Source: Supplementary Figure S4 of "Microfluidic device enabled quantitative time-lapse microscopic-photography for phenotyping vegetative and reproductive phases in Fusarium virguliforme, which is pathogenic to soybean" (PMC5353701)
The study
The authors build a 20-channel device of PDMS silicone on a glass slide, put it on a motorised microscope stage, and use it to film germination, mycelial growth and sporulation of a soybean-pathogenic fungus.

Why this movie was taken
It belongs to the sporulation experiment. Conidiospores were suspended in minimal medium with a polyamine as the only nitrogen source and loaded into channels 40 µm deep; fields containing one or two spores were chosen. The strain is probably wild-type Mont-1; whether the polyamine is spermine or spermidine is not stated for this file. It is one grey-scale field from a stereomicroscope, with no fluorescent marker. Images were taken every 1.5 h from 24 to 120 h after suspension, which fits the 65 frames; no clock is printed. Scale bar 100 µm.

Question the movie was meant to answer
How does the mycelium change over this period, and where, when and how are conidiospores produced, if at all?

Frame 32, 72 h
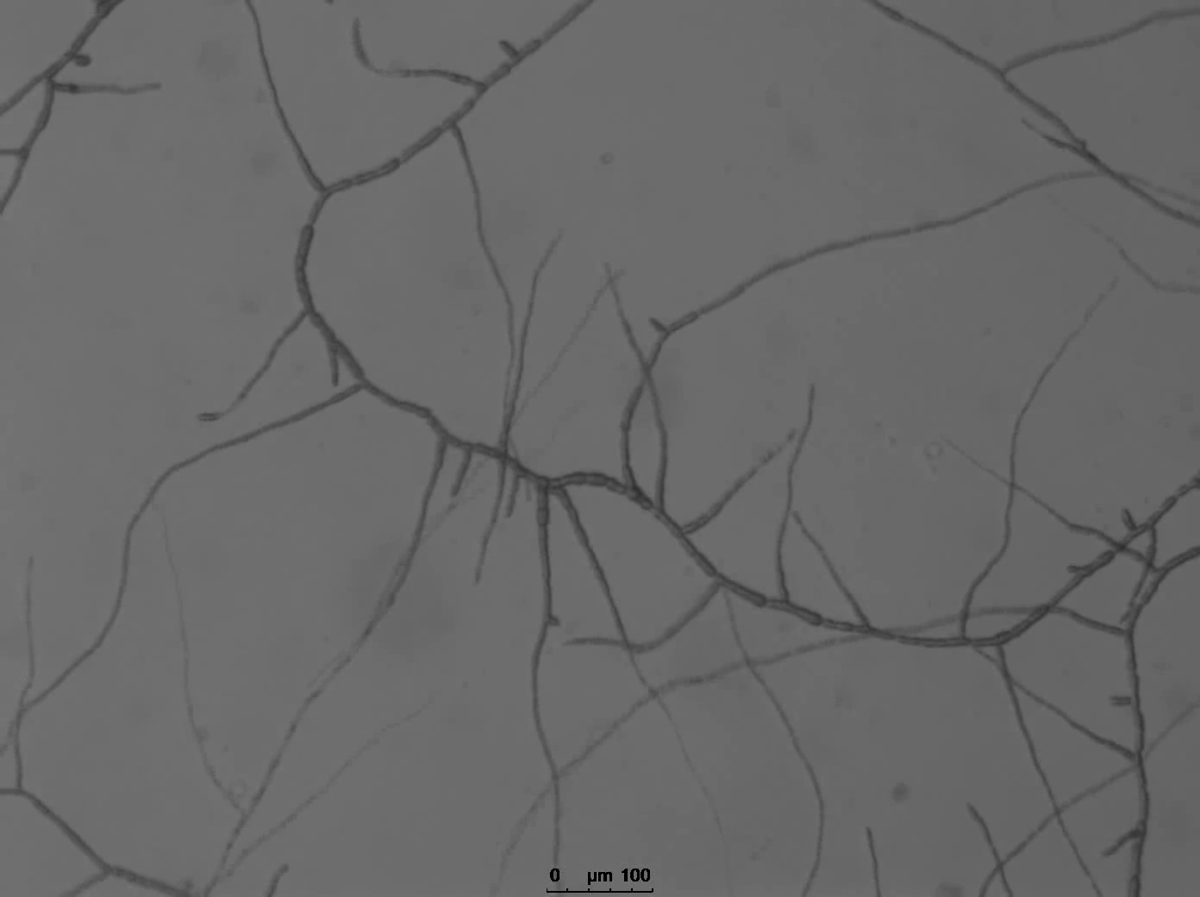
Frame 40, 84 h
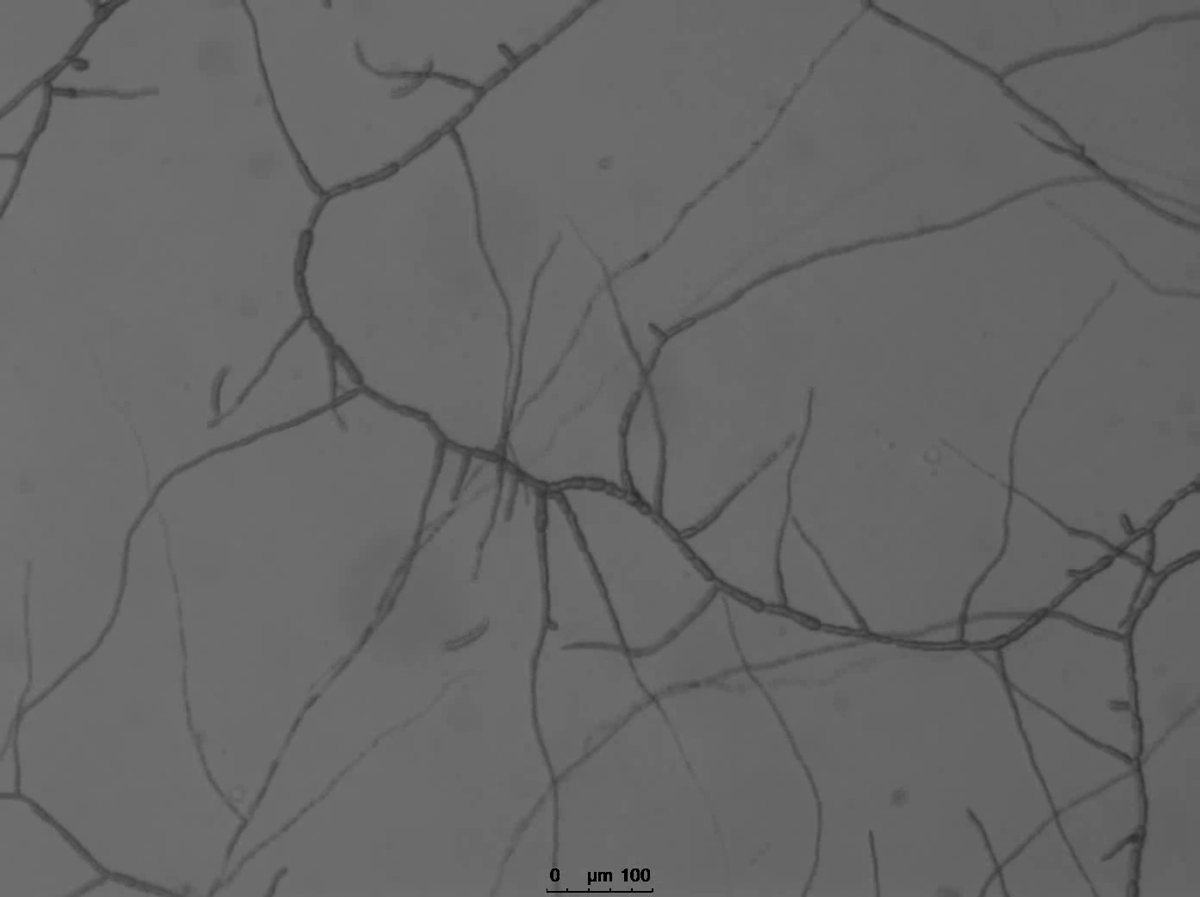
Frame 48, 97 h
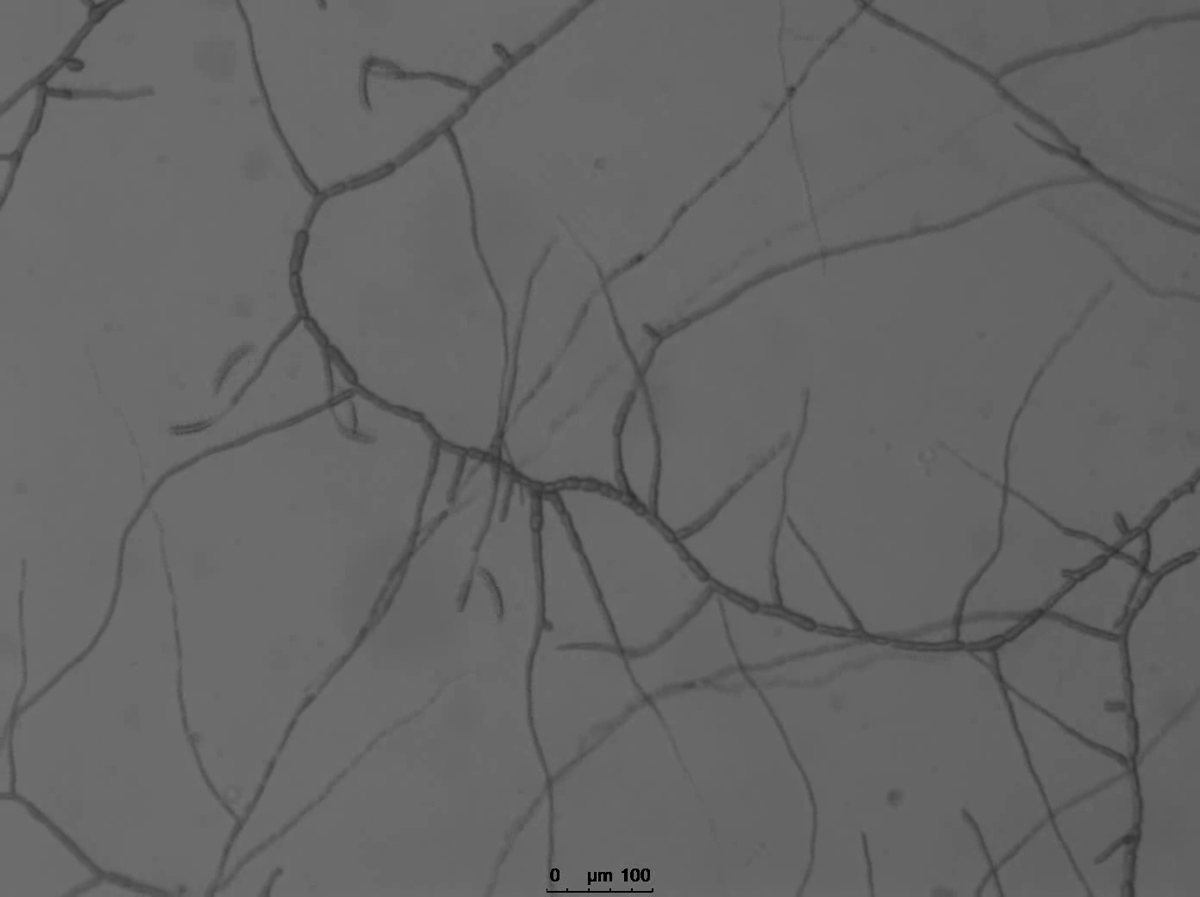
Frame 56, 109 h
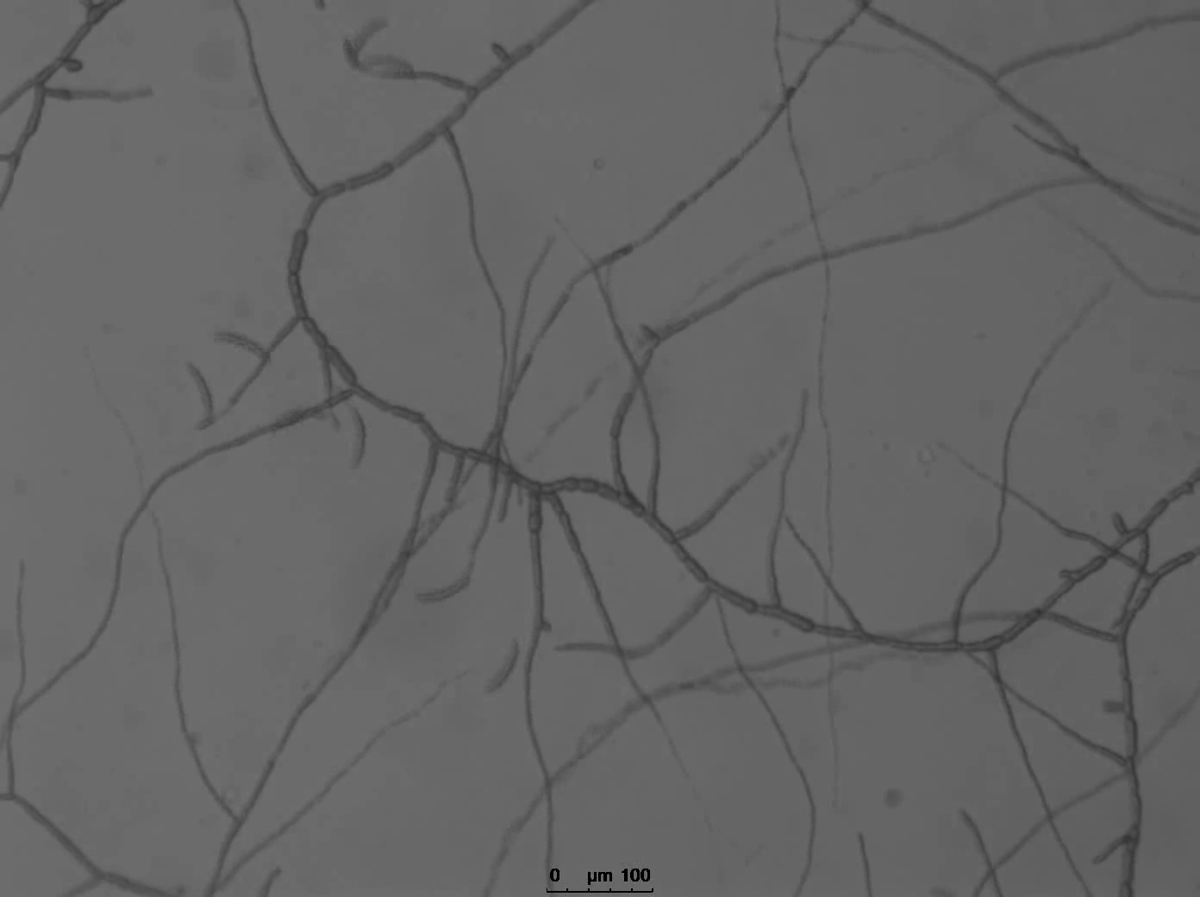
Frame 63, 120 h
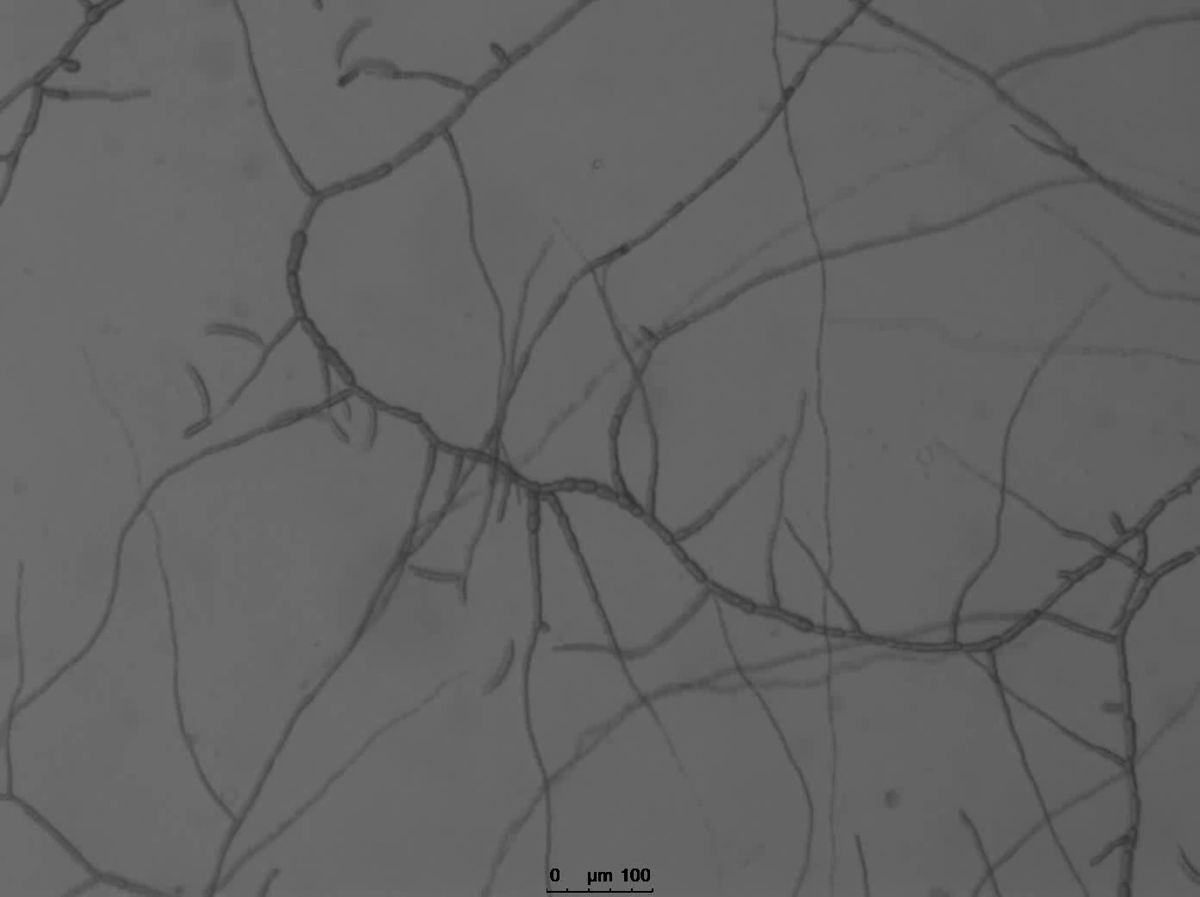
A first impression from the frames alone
One newcomer hypha thickens beyond its crossing with a resting branch tip, while its parallel neighbour stays thin and patchy. Seen: the first newcomer crosses the resting tip at about 72 h as a thin, pale thread. From about 81 h a short dark segment sits just beyond the crossing. By 100-120 h the hypha there is distinctly thick and dark, and the stretch below the crossing has darkened too. From about 111 h a short bridge-like feature may lie between branch and newcomer, but it is barely resolved. A second newcomer on a nearly parallel path stays pale and interrupted. Inference: after side contact, cytoplasm may flow from the resting branch into this hypha, so an apparently dead-end tip may become a feeder. Established knowledge: fungal hyphae can fuse and share cytoplasm. Alternatives are that the first newcomer is simply older, lies nearer the focal plane, or is better supplied from outside the field.

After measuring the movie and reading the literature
A darkening hypha owes little to its crossing
A young fungal thread does darken after crossing a branch, but it darkens on both sides of the crossing and, apart from one unexplained dark spot, by the same factor for its age as the other young threads we could measure, so the crossing need not be feeding it.

No test available here can show cytoplasm passing between hyphae, so the proposed feeding by fusion stays untested. What can be measured is whether darkening needs the crossing.

The darkening is real. The young hypha N1 crosses a branch tip at frame 32. By frames 36-37 a dark node lies about 45 px beyond, and density at 25-45 px rises from 0.62 to 3.11 by frame 63.

The wider pattern does not need the crossing. Timed from tip arrival in each 12-px chunk, density after 25 frames rises 2.7-fold in N1 beyond the crossing and 2.6-fold in N1 near the lower margin. It rises 2.7- and 2.4-fold in two stretches of the pale neighbour N2 and 2.5-fold in a west hypha: 5 of 5 segments, on 3 hyphae. N1 just upstream of the crossing also rises, 0.59 to 1.59. In the germination movie one germ tube, with no crossing seen, rises from 0.20 to 0.48. N2 looks static because it starts about three times paler and is more blurred.

Some measurements disagree. The node itself gains about fivefold and is unexplained. One upstream bin fell before frame 49 (0.52 to 0.41), and one thin hypha gained only 1.5-fold. These three hyphae are not independent: N1 and N2 enter at the same margin and the west hypha appears to join N1. I therefore claim no more than these segments.

One event tests the joint mechanically. Between frames 49 and 50 the N1 node jumps about 10 px up and 9 px left and the crossing slides about 20 px along the branch, while the branch centreline stays within about 1 px. Most of the node's darkening had already happened. I infer that no rigid fused wall held the two together; a torn or elastic joint remains possible.

The suspected bridge exists. A thin side thread is visible from frame 50 and reaches the branch near the old crossing by frames 58-63. It may be a fusing side branch, but it follows the node by about 20 h. The supposedly resting tip also resumes growth from about frame 36.

All five source figures and the text inspected concern germination, growth or conidium timing, not fusion or thickening of single hyphae. The nearest paper opened, on Podospora networks, states that overlap and fusion are hard to separate in such images. Ordinary darkening with time since tip passage is likely for the hypha as a whole (0.75); feeding through this crossing is unlikely (0.08).

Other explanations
1) Fusion at the crossing feeds N1. Test needed: marker exchange, not possible here. For: node excess near the crossing, later side thread. Against: equal fold change elsewhere at matched age, upstream darkening, the slide, node about 20 h before the visible side thread, and no fading of the branch below (0.92 to 1.36). About 0.08.
2) Supply through other contacts: N1 meets a parent branch nearly head-on at f26 and reaches the dark hypha at the upper border by about f40. For: N1 is darkest. Against: N1 low is already at 0.58 by f26; a second thread at f27-30 suggests passing alongside. About 0.12.
3) Age alone: explains the fold change, not the 2-3-fold level difference at equal age.
4) Focus: N2 is wider and more blurred (7-8 px against 5-6 px), so it looks patchy; integrated OD lessens but does not remove this.
5) Compression: pulses at f37, 49 and 61 sharpen features but do not give a continued rise, and the blank strip is flat.

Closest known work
Nearest opened: PMC7035296 (passages), Podospora network imaging: says crossings in 2-D transmitted light cannot be perfectly separated into overlap and anastomosis. Same: the ambiguity. Different: species, and no darkening of one hypha followed past a crossing. Left as new: only a worked case in which a slide and age-matched density argue against reading one crossing as a feeding joint. PMC5937734 (passages): Fusarium oxysporum fusion with organelle movement, fluorescent germlings, more mature hyphal fusions after 72 h. PMC3271119 (passages): Colletotrichum fusion with labelled nuclei. PMC4184795 and PMC7600787: abstracts only, fusion moves resources; fungal syncytia. No search hit reported thickening that starts at a crossing.

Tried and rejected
WITHDRAWN from the first version: N2 low 3.8-fold, because that path included the N1 base; N2 low in checks also left the hypha in part, so N2 low is not used. WITHDRAWN: calling the west hypha unrelated; it appears to join N1 near the lower margin. N2 far in a check jumped to a darker hypha and was remeasured. E has too few frames for the 25-frame test, and it crosses N1, so it is not an uncrossed control. The 8-25 px bin is contaminated by the branch and side thread. Newcomer y at x=575 was unstable. Landmark 'N1 pre' at f49-50 hit the search limit with match 0.51 and is not used.

